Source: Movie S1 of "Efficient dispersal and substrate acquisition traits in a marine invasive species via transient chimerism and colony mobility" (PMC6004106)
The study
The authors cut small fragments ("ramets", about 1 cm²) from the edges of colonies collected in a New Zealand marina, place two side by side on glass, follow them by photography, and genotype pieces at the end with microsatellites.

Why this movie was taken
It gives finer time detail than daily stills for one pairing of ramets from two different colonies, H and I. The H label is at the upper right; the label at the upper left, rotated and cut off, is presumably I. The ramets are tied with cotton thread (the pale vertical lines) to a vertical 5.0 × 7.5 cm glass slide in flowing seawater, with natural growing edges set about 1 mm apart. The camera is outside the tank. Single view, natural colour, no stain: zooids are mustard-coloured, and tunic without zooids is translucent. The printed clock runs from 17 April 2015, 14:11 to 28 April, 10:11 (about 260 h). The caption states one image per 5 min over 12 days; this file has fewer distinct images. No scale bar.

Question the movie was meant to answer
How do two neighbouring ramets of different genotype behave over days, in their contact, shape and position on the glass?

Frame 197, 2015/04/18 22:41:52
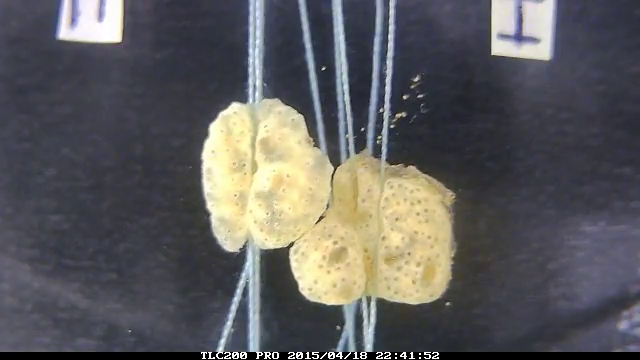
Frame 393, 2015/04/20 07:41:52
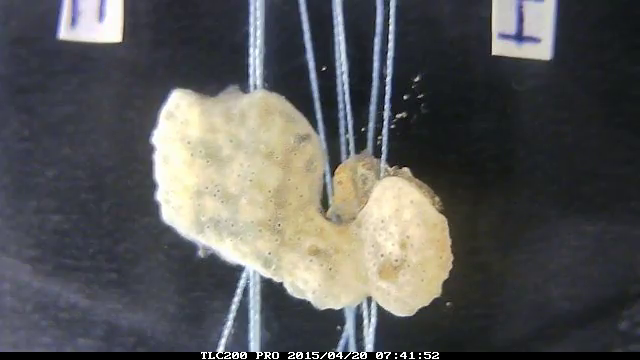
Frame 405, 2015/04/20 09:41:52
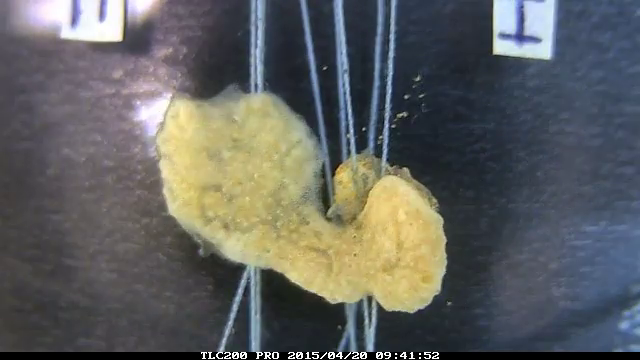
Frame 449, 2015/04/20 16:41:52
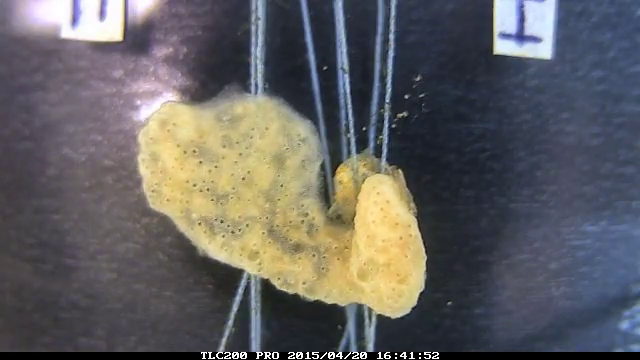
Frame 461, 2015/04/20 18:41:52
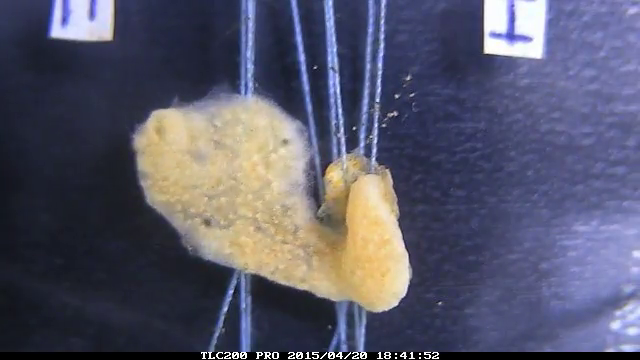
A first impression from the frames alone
Recurrent whole-colony shutdowns at all hours without a consistent external trigger. I repeatedly lost nearly all visible siphons, drew in its margin by several percent and reopened within about one to two hours. Many intervals were about 4 to 8 h, day and night, often with steady light and a still slide. On 24 April closure preceded the light change. Colonial pumping rest is plausible from other ascidians, but a self-running cycle of several hours here is an inference: flow, particles or tank disturbances were not recorded.

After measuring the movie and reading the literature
Sea-squirt colonies close together after joining
In one filmed pair, a sea-squirt colony repeatedly closed its feeding openings and shrank for an hour or two, and after it joined a genetically different neighbour the two usually closed together; whether the joining caused this is untested.

What is missing comes first: there is no stimulus log, no second fusing pair on film, and only half-hour images. Cause and mechanism are therefore untested, and no calls remained to go further.

The left ramet repeatedly closes nearly all its siphons, turns pale, pulls in its edge and reopens. I saw this by eye in 14 episodes. A siphon score falls with them while the same score on threads and specks stays level. Area drops 7-11% in five of seven events measured, and most closures last 1.5-2.5 hours.

The first reader's interpretation is partly right. Eight of 19 scored closures had no visible disturbance in the previous two hours, some at night. But closures are more frequent after light changes, slide shifts and restarts: 11 of 19 against about four expected, p = 0.005. Removing an artefact, a closure that began before its light change and a doubtful jump leaves 8 of 16; removing two that coincide with lighting changes leaves 6 of 14, not retested. A several-hour cycle is not shown (p = 0.12). The letters also seem swapped: genotyping puts H in the left mass.

The neighbour is more informative. Before contact, none of three episodes seen by eye was shared (frames 160, 178 and 259). From 19 to 22 April, while the two were joined, six of six episodes seen by eye on both sides were shared, five of them without a visible prompt. By score, eight of nine left closures were matched and the ninth was at threshold; correlation rose from -0.06 to 0.85 and then 0.63.

Several results count against fusion as the cause. The right ramet closed alone once while joined (k211). Early closures were local even within one ramet, lobe by lobe, so recovery from cutting and tying could explain part of the change. The early score is insensitive. After k222 the score suggests sharing while right siphons still look open. Movie S2, a non-fusing pair, shows few and poorly resolved closures.

The best explanation is colony-wide protective or resting contraction, partly provoked, shared in this pair once tissue was continuous. I put the role of joining at 0.45.

The source paper does not report siphon closure. Botryllus closes siphons spontaneously and sometimes synchronously, so this is a new case of a known kind. What is left as new is shared closure between two genotypes, in one pair. The original 5-minute images, with logged flow and vibration and with fused, touching and separate pairs, would decide it.

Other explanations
1. Recovery: after cutting and tying, lobes first act locally, then whole ramets respond. For: lobe-level closures at frames 178 and 259. Against: it alone does not make two ramets close in the same half hour without a shared signal. Likelihood 0.2 (with rival 2, as the account of the shared closures).
2. Unlogged shared stimuli (flow, vibration, particles) from day 3 on. For: closures are enriched after visible disturbances; k153 and k203 follow them. Against: 5 of 6 shared closures seen by eye have no visible prompt; right closes alone at k211. Likelihood 0.35.
3. All closures provoked by people or equipment. For: 11 of 19 as scored, 6 to 8 after strict pruning; 09:11 closures on 22 and 24 April fall at a usual hour of light changes. Against: 04:41, 02:41 and 01:11 closures in a still scene; one-sided closures. Likelihood 0.2.
4. Several-hour clock. Against: p = 0.12, weak autocorrelation, gaps of 15 and about 37 h. Likelihood 0.1.
5. Feeding three times a week: too rare to be the main cause, feeding times unknown. Likelihood 0.03.
6. Image artefact: explains k297, perhaps k135 and k183; not the 14 seen by eye. Likelihood 0.02.

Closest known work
Nearest opened: PMC9720745, Botryllus schlosseri (passages). Same: periodic, usually non-rhythmic spontaneous siphon closure; sister zooids sometimes close together without stimulus; closure after a tap; mechanical coupling through tunic suggested. Differs: vessel-linked species, 15-min recordings, zooids of one module. Left as new: closures of 1-2 h over whole D. vexillum ramets, and shared closure between two genotypes after joining (one pair).
PMC6821838, D. vexillum fusion (word search only, no match on contract, siphon, synchron, coordinat).
Not opened, search openings only: PMC13596531 (Botryllus); PMC1502136 and PMC5157188 (sponge contractions).
From memory, not opened: Mackie and Singla 1987, conduction and contraction in Diplosoma tunic; if recalled correctly it would supply the mechanism and lower novelty.

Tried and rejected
Area, spot counts and bottom-hat score: failed in brown light and on debris. k297 rejected by eye. Test for a several-hour rhythm: none found. My earlier claim that coupling loosens as zooids withdraw is dropped: score and eye disagree after k222. The 11 of 19 disturbance count is narrowed to 6-8 of 14-16. A dip of the right score at k15-18 (0.59) was not checked by eye. The right-ramet region was redefined at k150. Movie S2 is too poorly resolved for an event series; its right signal is invalid after about k275. Left signal after k330 has little contrast, so absence of closures from k330 to 400 rests on sparse views.

